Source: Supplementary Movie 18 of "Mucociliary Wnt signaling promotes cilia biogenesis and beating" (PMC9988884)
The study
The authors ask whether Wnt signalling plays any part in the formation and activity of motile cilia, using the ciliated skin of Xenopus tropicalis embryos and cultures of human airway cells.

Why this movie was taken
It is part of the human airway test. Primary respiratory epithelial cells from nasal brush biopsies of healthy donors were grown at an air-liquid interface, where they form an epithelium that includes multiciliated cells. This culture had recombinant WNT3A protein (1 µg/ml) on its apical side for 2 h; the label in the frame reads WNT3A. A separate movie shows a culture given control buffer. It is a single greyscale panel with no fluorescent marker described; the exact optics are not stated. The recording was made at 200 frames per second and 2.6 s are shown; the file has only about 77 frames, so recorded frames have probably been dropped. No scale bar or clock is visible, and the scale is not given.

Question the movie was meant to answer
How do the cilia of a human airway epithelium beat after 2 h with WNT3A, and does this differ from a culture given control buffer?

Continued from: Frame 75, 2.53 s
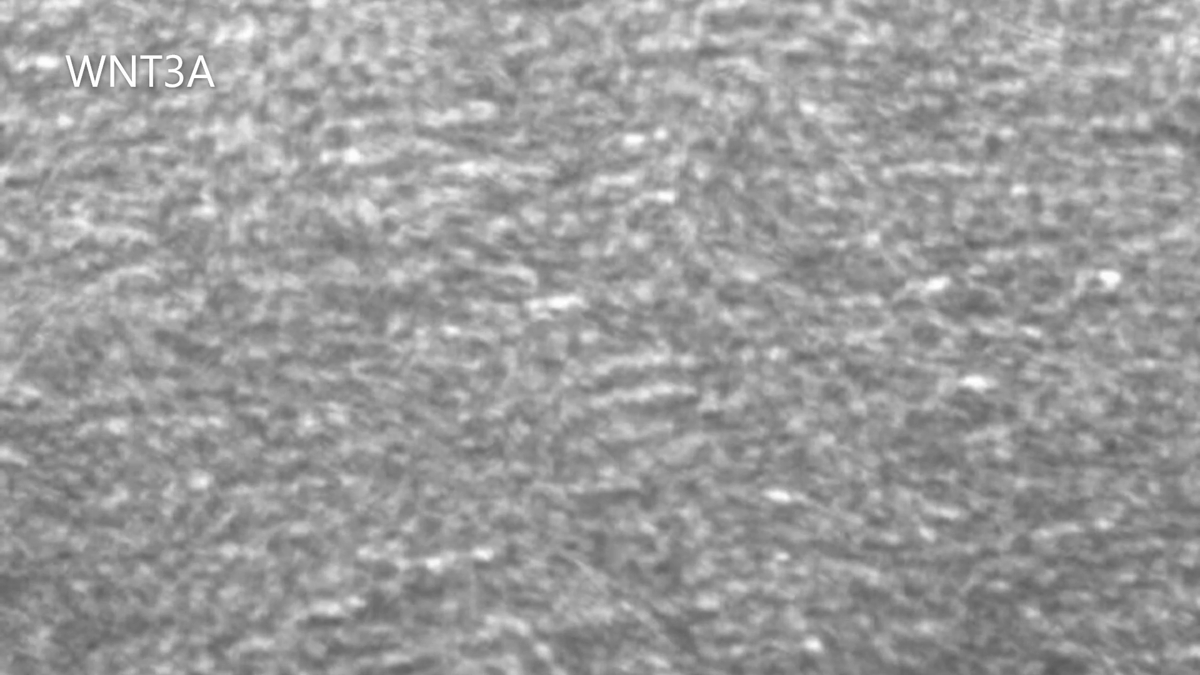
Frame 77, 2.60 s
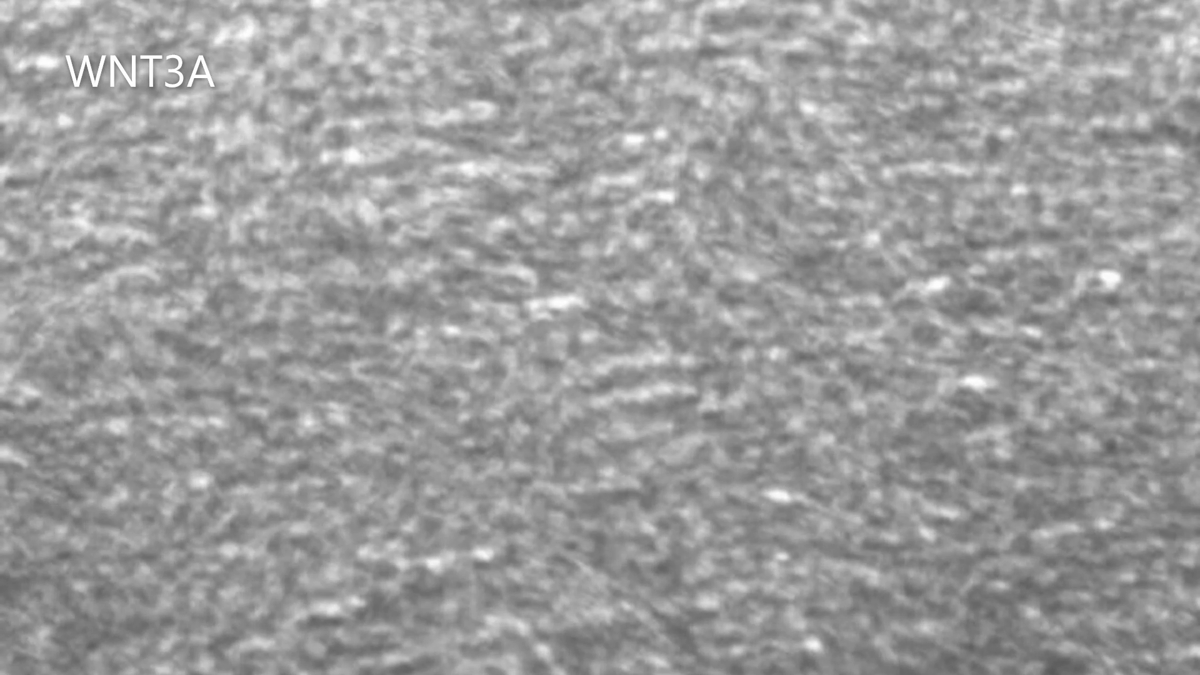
The cilia are still beating as the clip ends, at about 12 cycles per second in a typical patch, or some 30 beats in 2.6 s. The spot beside the dark hollow pulsed about 27 times in that span. The curved ridge, the isolated bright spot and oblique streak below it, and the stacked streaks near the centre never moved, so they are probably fixed apical structures beneath or between the cilia.

After 2 h with WNT3A this surface is therefore brisk, not arrested. The control culture flickers in the same way at about 8 cycles per second, so the treated field appears faster, as would fit a rapid Wnt effect on existing axonemes. That remains a guess: each culture is one field without its own baseline, and samples 29 times per second cannot exclude that the true rates are 17 and 21.

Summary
Human airway epithelium clears mucus with multiciliated cells. In each motile cilium, ATP-driven dyneins slide axonemal microtubules to produce an effective and a recovery stroke, and in healthy airways this repeats about ten times per second. WNT3A could reach existing cilia through Frizzled and LRP5/6. Two hours is probably too short for many new multiciliated cells to form, though early transcription is possible.

From 0.00 to 2.60 s the cilia beat throughout. Single shafts are not resolved, but small patches of fine texture brighten and dim rhythmically, typically about 12 times per second, over more than four fifths of the field. One bright spot beside a dark hollow pulses 10 to 11 times per second. Patches differ in rate and timing, and the rhythm neither strengthens, weakens nor pauses. The curved ridge, the stacked streaks and the bright spots stay in place, so they are probably apical structures or adherent mucus. The rhythm fits ciliary rates only if frames were dropped, so the clip really lasts 2.6 s.

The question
The movie answers the first part: after 2 h with WNT3A the cilia beat widely and steadily, at about 12 cycles per second, with the middle half of patches between about 11 and 13. For the second part, the control culture read in the same way beats at about 8 cycles per second, with the middle half near 7.6 to 8.4. The WNT3A field is therefore probably about one and a half times as fast. This fits the study's description of frog embryos gliding faster after 2 h with WNT3A.

Two limits remain. At about 29 samples per second, 12 could be 17, and 8 could be 21. Published nasal cultures at 37 °C beat 5 to 17 times per second (PMC12193728), so 8 is the likelier control rate, and WNT3A would then be faster at either value. Second, this is one field per condition, with no baseline. The pair supports acceleration; it does not prove that WNT3A caused it, or how. The original recordings from several donors are needed.

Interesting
First, the two cultures differ clearly in rhythm but both beat over most of the field. WNT3A might raise the pace of existing cilia, perhaps through GSK3 and phosphatases, without adding ciliated area. My confidence is moderate in the difference and low in the cause. Filming the same fields before and after WNT3A, with and without the Wnt inhibitor DKK1, would test it.

Second, each patch tends to keep its own rate, and beating is in step only over distances no greater than the short surface streaks. Groups of cilia probably set their own pace, with weak coupling between them. My confidence is moderate, because the scale is unknown. Staining cell borders after filming would show whether a patch is one cell.

Third, bright spots are not carried away although cilia beat around them. They may be attached to the cells, or mucus may be too firm to move. I am confident that they stay put, but not why. Washing away mucus and adding tracer beads would separate attachment from lack of flow, and show whether faster beating clears faster.

